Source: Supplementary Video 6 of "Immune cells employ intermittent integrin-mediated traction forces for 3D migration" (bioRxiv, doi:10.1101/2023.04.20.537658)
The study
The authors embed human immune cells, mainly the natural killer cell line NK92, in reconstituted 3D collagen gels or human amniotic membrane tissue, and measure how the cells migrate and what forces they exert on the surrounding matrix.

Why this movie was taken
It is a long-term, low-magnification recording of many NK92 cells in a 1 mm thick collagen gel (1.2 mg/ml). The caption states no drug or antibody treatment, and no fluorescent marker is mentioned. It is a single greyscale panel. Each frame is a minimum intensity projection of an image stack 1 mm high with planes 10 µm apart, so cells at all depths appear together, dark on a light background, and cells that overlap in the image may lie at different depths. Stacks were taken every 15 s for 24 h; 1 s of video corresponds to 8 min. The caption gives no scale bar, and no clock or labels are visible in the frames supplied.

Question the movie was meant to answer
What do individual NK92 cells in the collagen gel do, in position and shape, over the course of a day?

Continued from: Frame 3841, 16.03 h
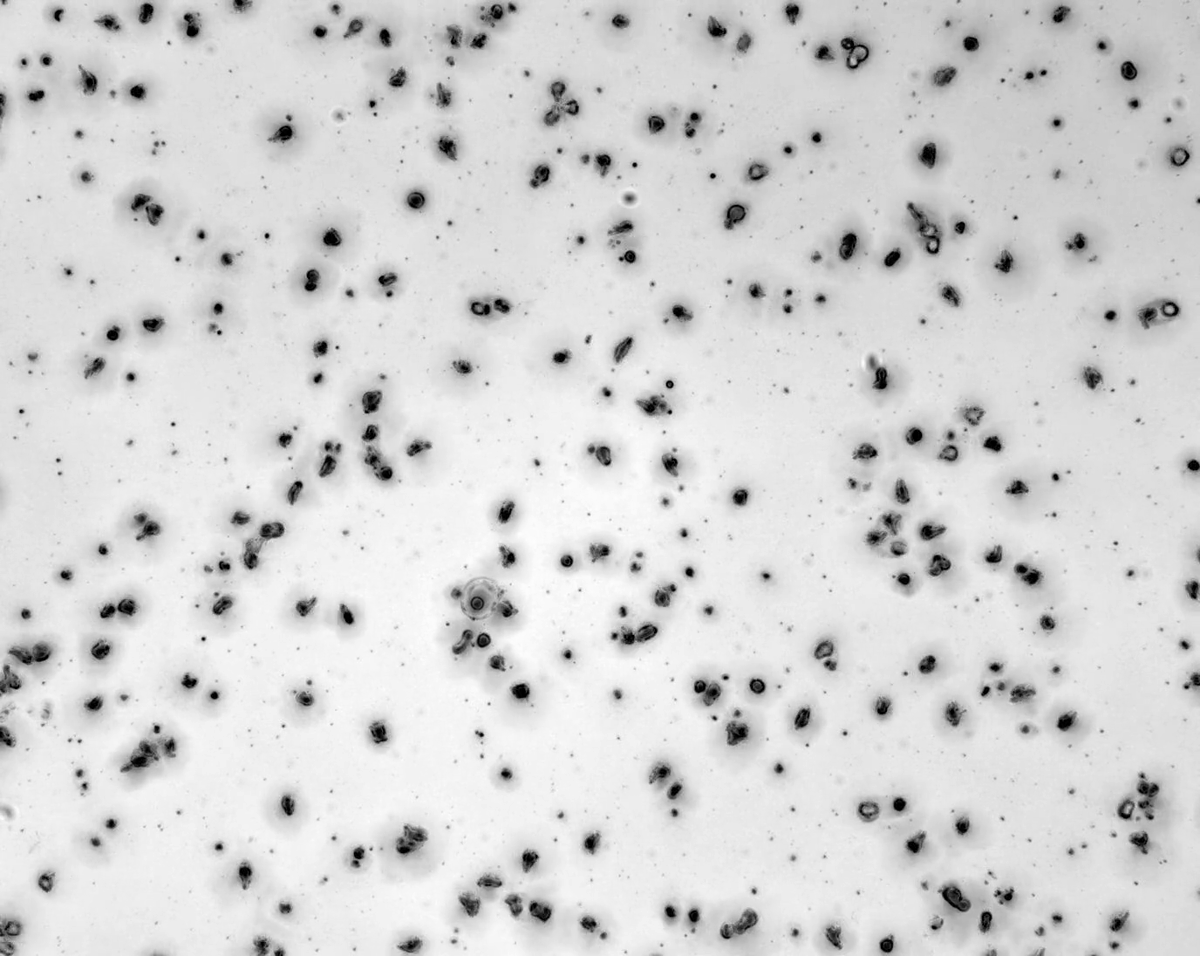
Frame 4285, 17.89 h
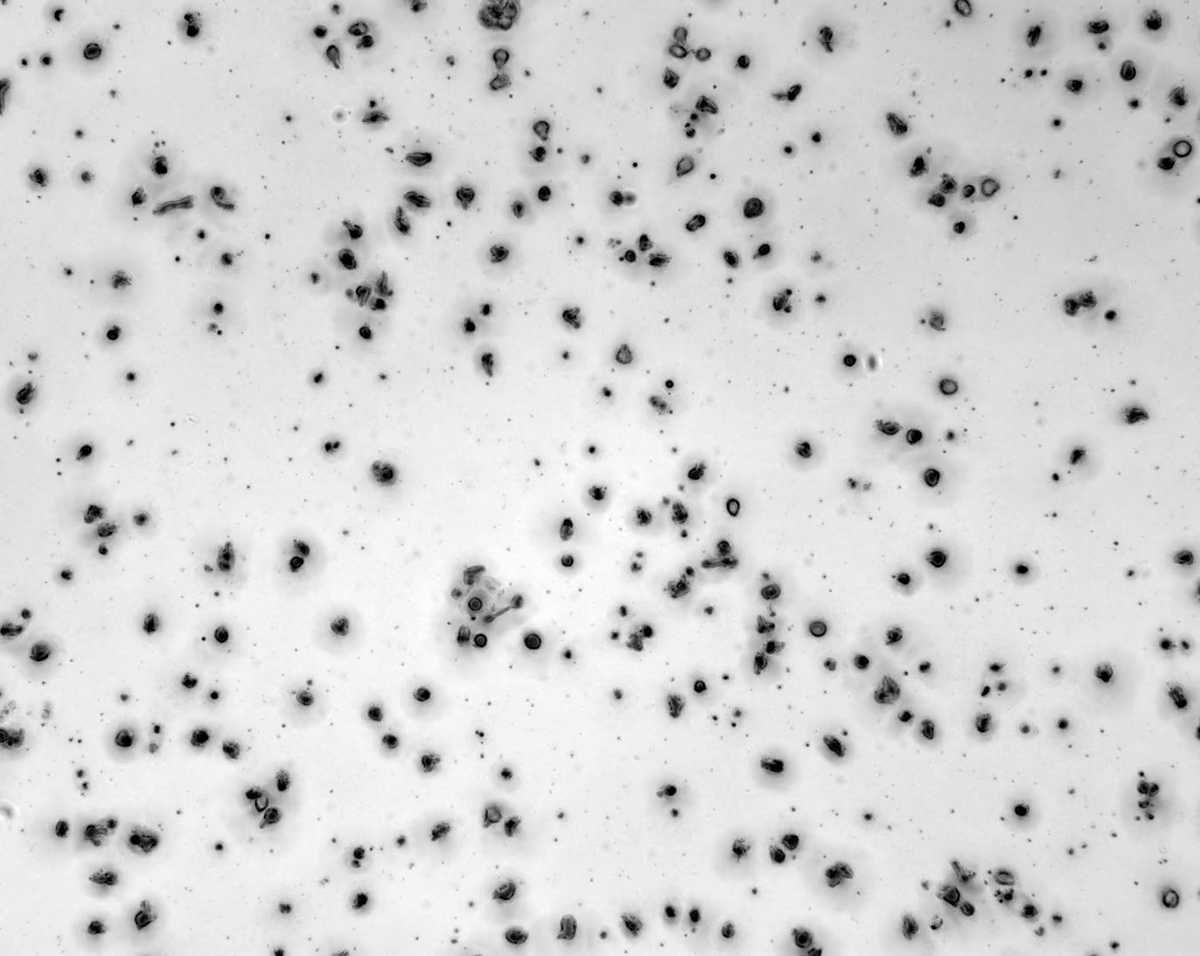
The giant cell stays inert while NK92 cells work around it. Its thin disc margin and dark inner body hardly change from 16.03 to 17.89 h. What makes the outline look angular is a separate NK92 cell that presses against its lower right side by 16.2 h and is drawn out there from about 16.3 h, keeping a rounded end and a long, thin process until 17.89 h. Such long stretching without progress suggests a rear or process snagged on the remnant or on nearby fibres. Other cells crowd the lower side at 16.34–16.65 h and then leave. Death of the giant cell remains the likeliest reading, but neither engulfment nor lysis is shown.

In the upper left, a pair gives way to a curved, elongated form by 16.65 h that stays nearly in place through 17.89 h, while motile cells pass. Strong elongation without travel suggests a snagged cell or adherent partners pulling against each other.

Elsewhere NK92 migration continues unabated: the left-of-centre clump disperses by 16.65 h, and a tight knot in the upper middle forms by 16.96 h and loosens by 17.58 h. A larger mass at the top edge persists from 16.96 h.

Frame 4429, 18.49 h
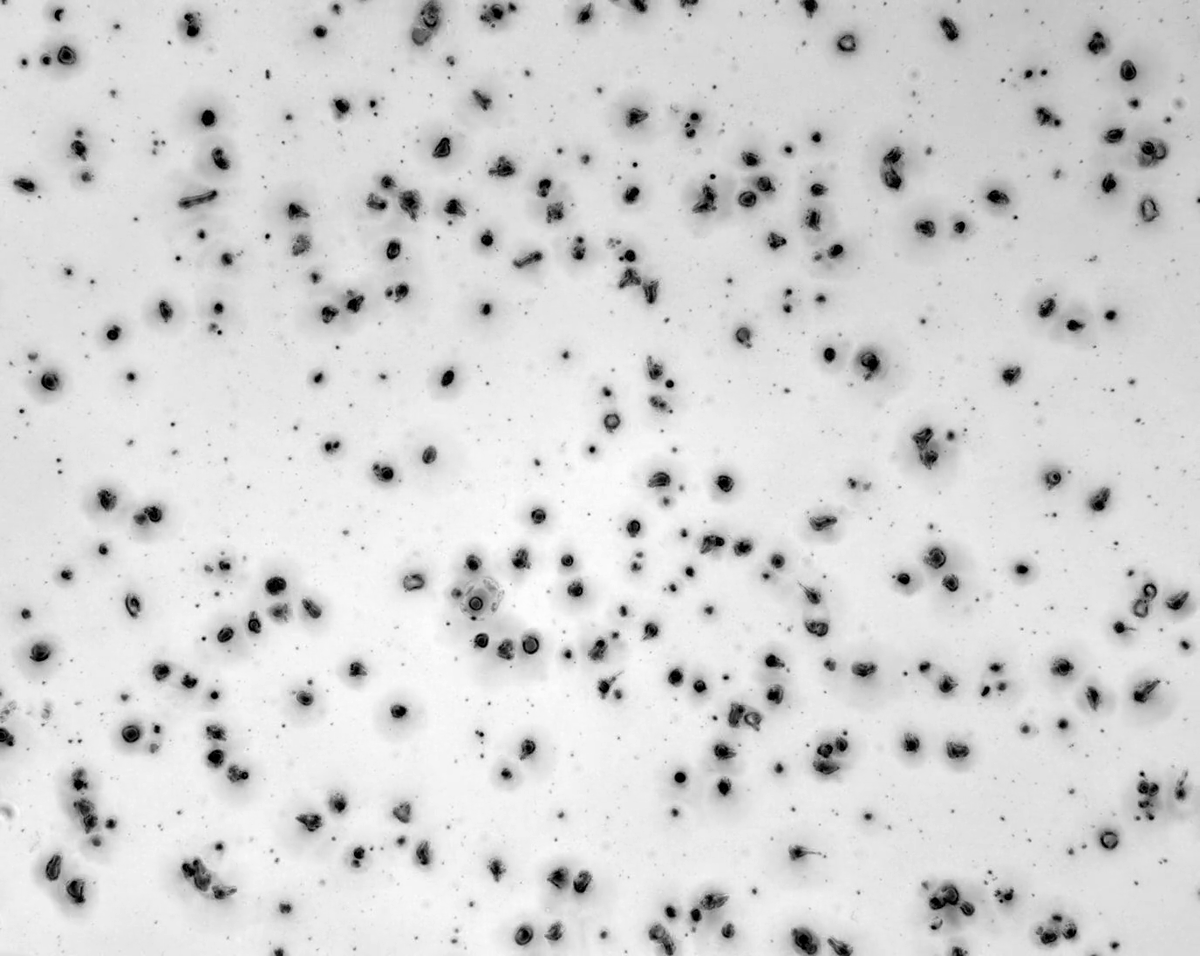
The NK92 cell stretched beside the giant remnant finally frees itself: it is still drawn out at 17.99 h, has shortened and broadened beside the body by 18.09 h, and by 18.19 h the process is gone. A snagged rear that retracted would fit, after well over an hour of holding. As other cells leave, a pale, patchy outline remains around the same unmoving dark inner body. Death is the likely explanation, but nothing shows who caused it.

In the upper right, a pale-centred ring-like cell turns oval and becomes two touching rings between 18.04 and 18.16 h, with both still together afterwards. This is probably a division, and a darker cell is joining the pair by 18.46 h, so sister cells may seed a cohering group.

Other NK92 encounters stay brief. The upper-left gathering tightens until 18.09 h, opens by 18.29 h and scatters by 18.49 h. Near the centre, a ring-like cell overlies a fixed pair of small bodies at 18.19–18.29 h, then departs leaving them in place. Left of centre, what looked like one cell resolves into two by 18.09 h; one moves off while the other, fixed for hours, stays, so separation of overlapping cells is likelier than division.

The elongated form in the upper left tilts but hardly travels, as if still tethered.

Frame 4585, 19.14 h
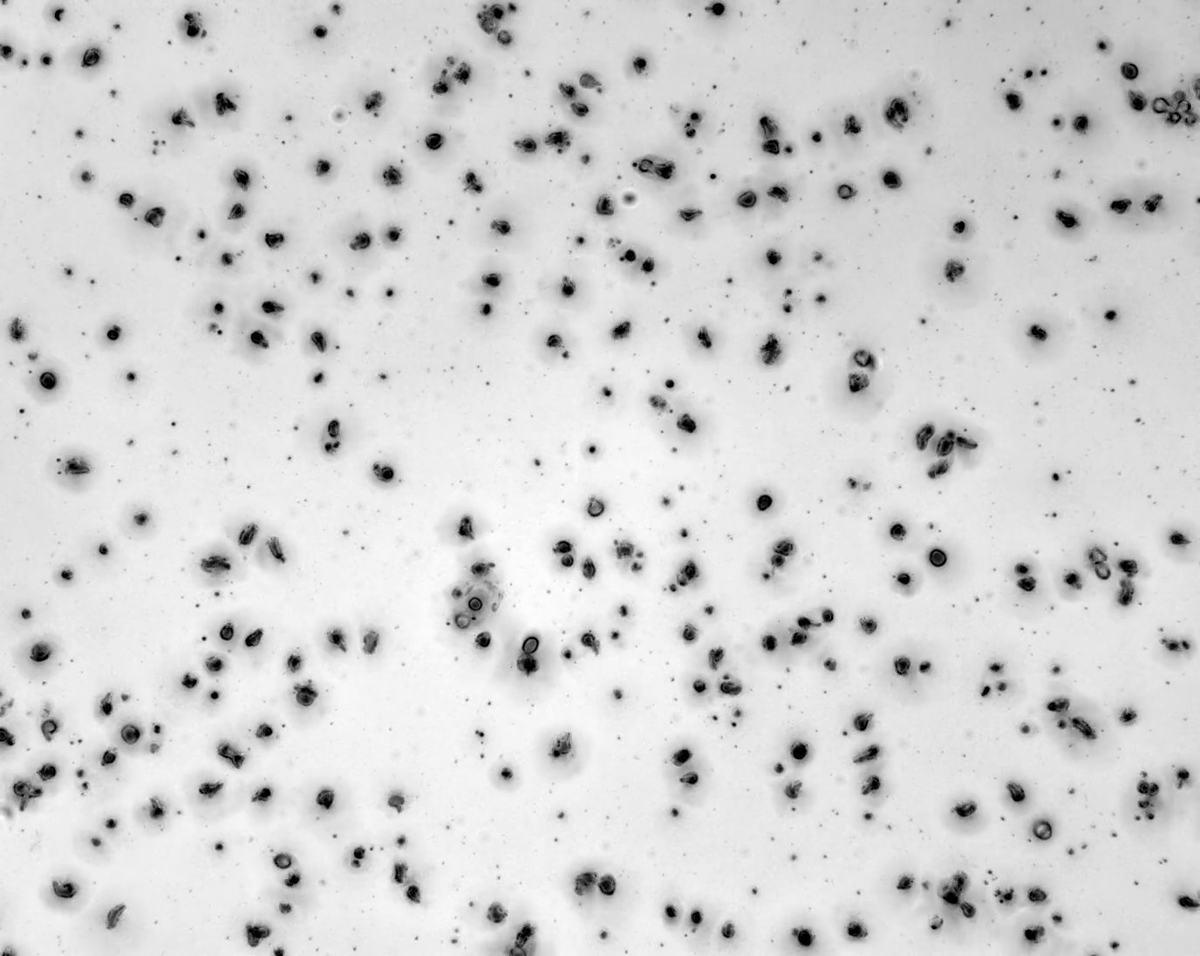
The NK92 population shows that a rounded outline does not always mean a stalled cell. The ring-like cell near the centre had not finished with the fixed small bodies: it loops back to them by 18.71 h, bends as it passes at 18.81 h, then travels down and away, ring-like again by 18.92 h. It leaves them in place, so this looks like a repeat visit, or passage at another depth, rather than capture.

By contrast, a truly fixed round cell in the upper middle is surrounded by a crowd around 18.71 h and left unchanged by 19.14 h.

Pale-centred cells again seem to cohere. In the upper right they gather into a clump by 18.60 h, which opens into a rosette of about six by 19.14 h while drifting little.

The upper-left elongated form is no longer recognisable by about 18.8 h, so its tether probably gave way. The giant body's inner dark body stays put as cells regroup over its edges, consistent with a passive remnant.

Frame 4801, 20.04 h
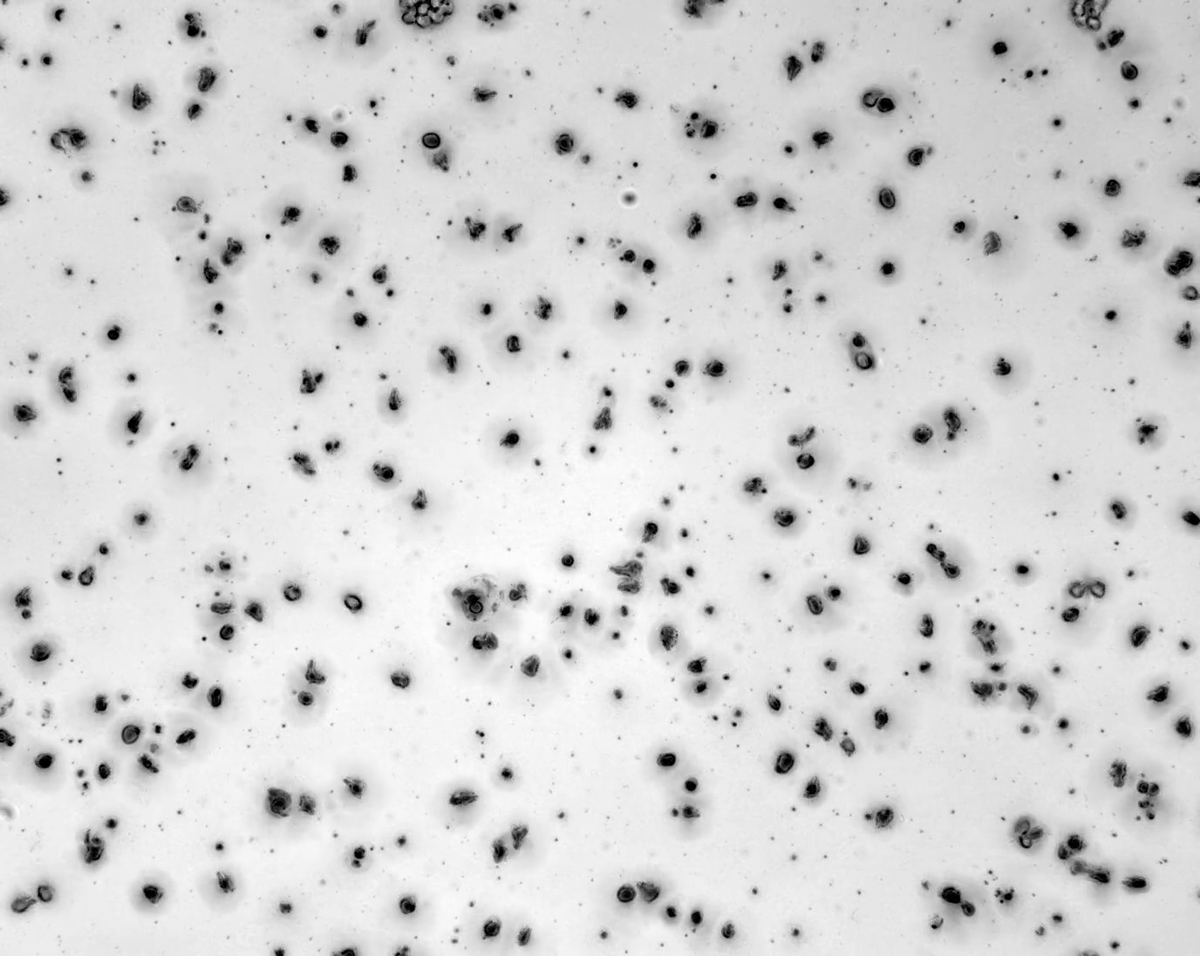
Cohesion again separates NK92 cells into lasting and fleeting associations. The pale-centred rosette in the upper right lengthens by 19.29 h, packs together by 19.59 h, and travels as a unit to the top edge by 20.04 h. Another pale-centred mass, about a dozen cells, has come into view at the top edge by 20.04 h. By contrast, the darker group right of centre drops from four or five cells to a pair by 19.44 h. A pair of ring-like cells farther right repeatedly changes orientation yet stays joined with little net travel; the partners probably adhere while pulling in different directions.

The long-fixed round cell in the right half is probably dividing. It loses its clean ring outline by 19.44 h, and a neighbour crosses it at 19.5–19.7 h and moves off below. Left alone, the cell lengthens by 19.92 h and is narrowed into two lobes of similar size at 20.0 h, so overlap with that neighbour no longer explains the second lobe. A single cell squeezing through a pore could also form a waist.

The giant body's inner dark body stays fixed within a ragged, patchy outline, still fitting a passive remnant.

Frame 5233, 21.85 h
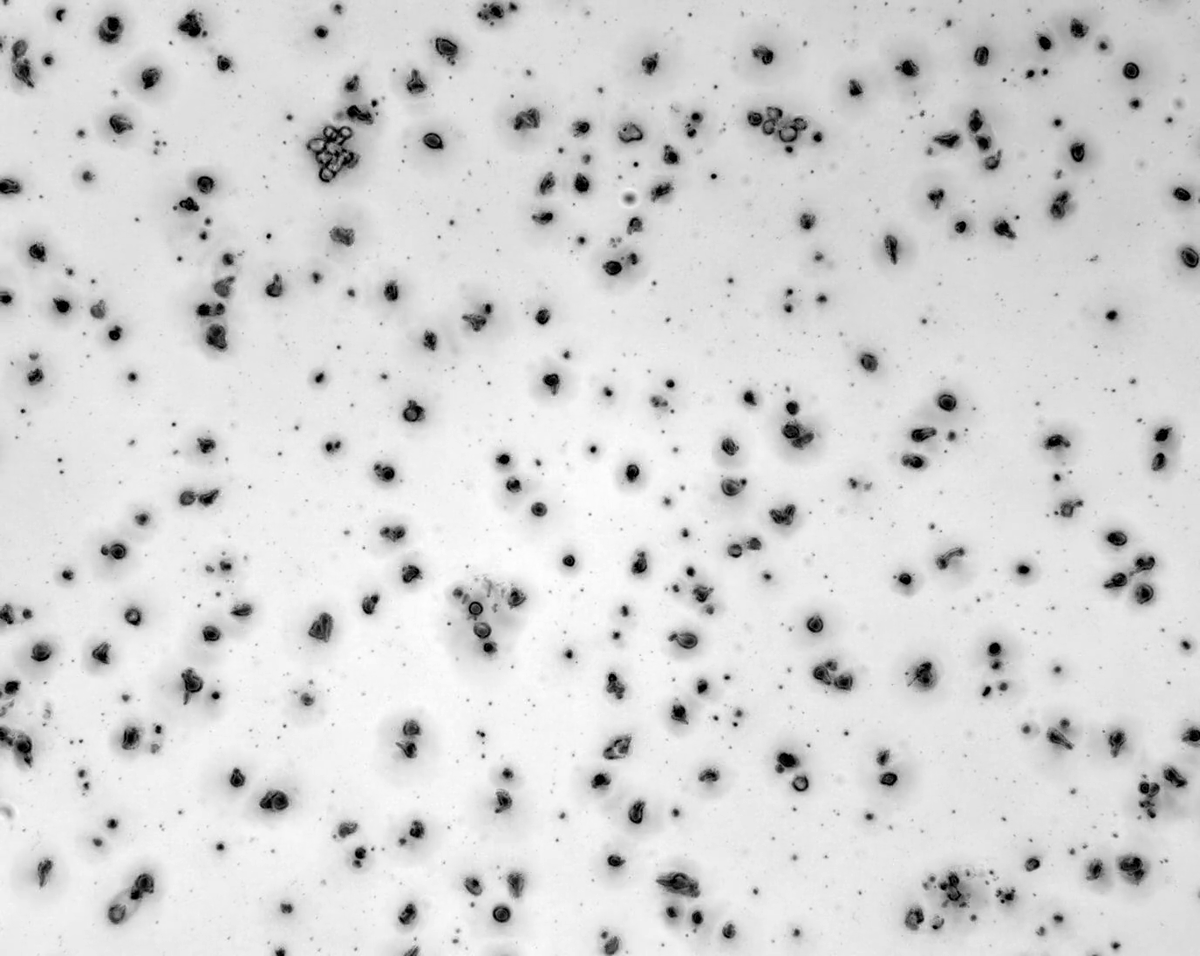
Pale-centred NK92 cells now show their largest durable cohesion. About a dozen enter together from the top edge by 20.34 h, retreat toward it by 20.94 h, then come down and leftward until 21.85 h, rearranging without scattering. The smaller upper-right rosette crosses many cell diameters leftward and downward from 20.94 h, opening into about six cells. Both groups move downward together in the last hour, so passive drift in fluid at a gel surface could contribute to what I called group migration.

Near the lower right, a large cell dies. An elongated body with a smaller cell attached has lain there for hours; from about 20.7 h it becomes ragged, and by 21.0 h it has broken into a patch of many small bodies around a dark centre, which persists. Such rapid fragmentation fits apoptosis. A motile cell touches it at 20.67–20.8 h as the break-up begins, too late to tell attack from chance contact.

Life continues beside this: in the upper right and right of centre, round cells pinch in two at 20.5 and 21.5 h, the first pair having parted by 20.96 h.

The giant remnant keeps its fixed inner body. A stretched cell or string of cells reaches out from its edge from about 20.3 h until 21.6 h and is gone by 21.85 h. The fixed upper-middle cell turns slightly oval without migrating.

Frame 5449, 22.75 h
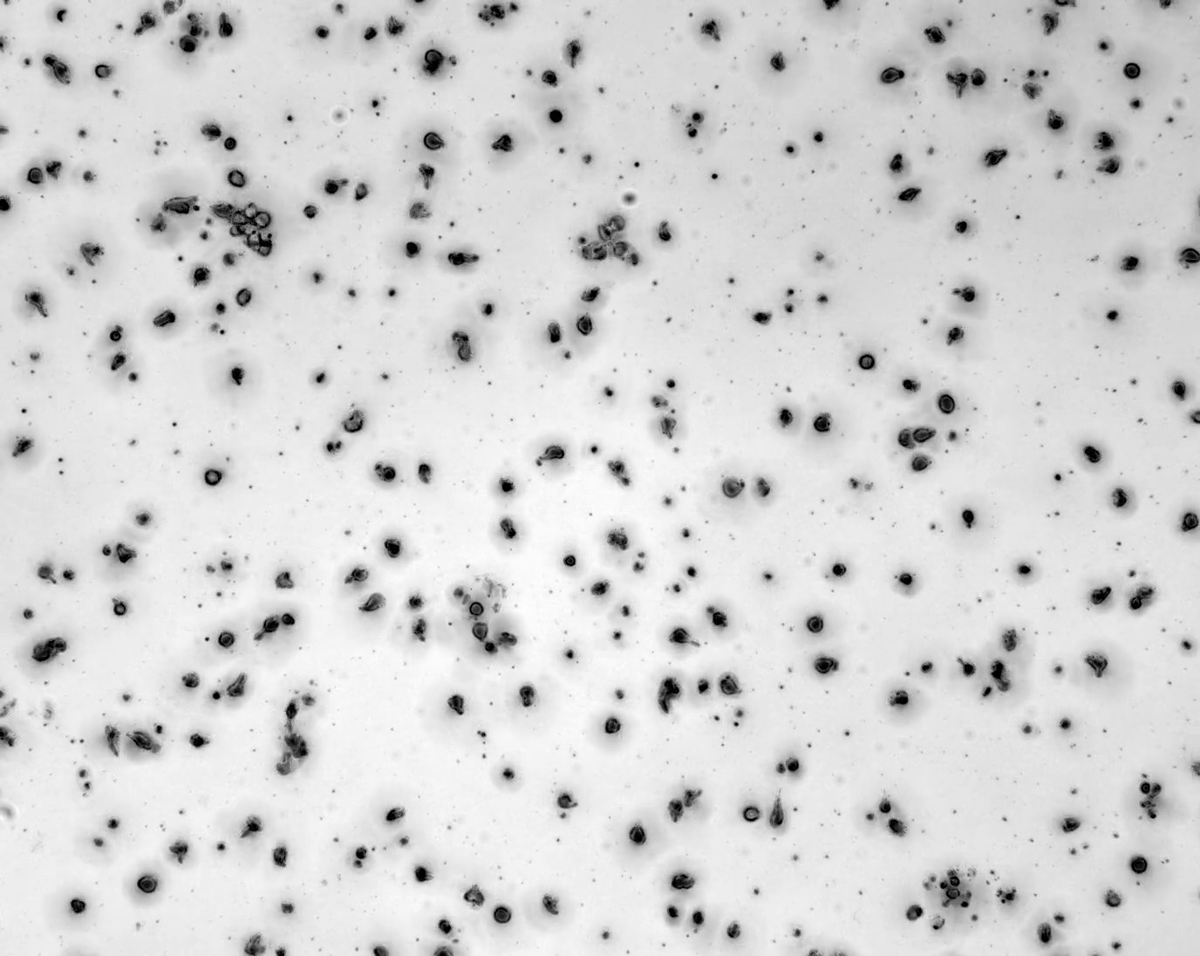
NK92 groups now move on separate schedules, which weakens my suggestion that a shared fluid drift carries the pale-centred cells. The larger group comes down until 22.15 h, then nearly stalls until 22.6 h, while the smaller rosette goes on leftward and downward. Independent pauses fit active cell movement better, although local flow is not excluded. During its stall the larger group opens into arms by 22.30 h and looks smaller and tighter by 22.45 h, with separate cells lying just to its left. It probably shed members, though stacking in depth could hide some.

Single cells can also stop. What is probably one ring-like cell left of centre travels many cell diameters until 22.45 h, then stays round and in place to 22.75 h. This would be the reverse of the polarising switch seen earlier, whether a pause or a lasting stop.

The lower-right patch of small bodies and the giant remnant's inner body remain fixed as neighbours come and go, consistent with dead material.

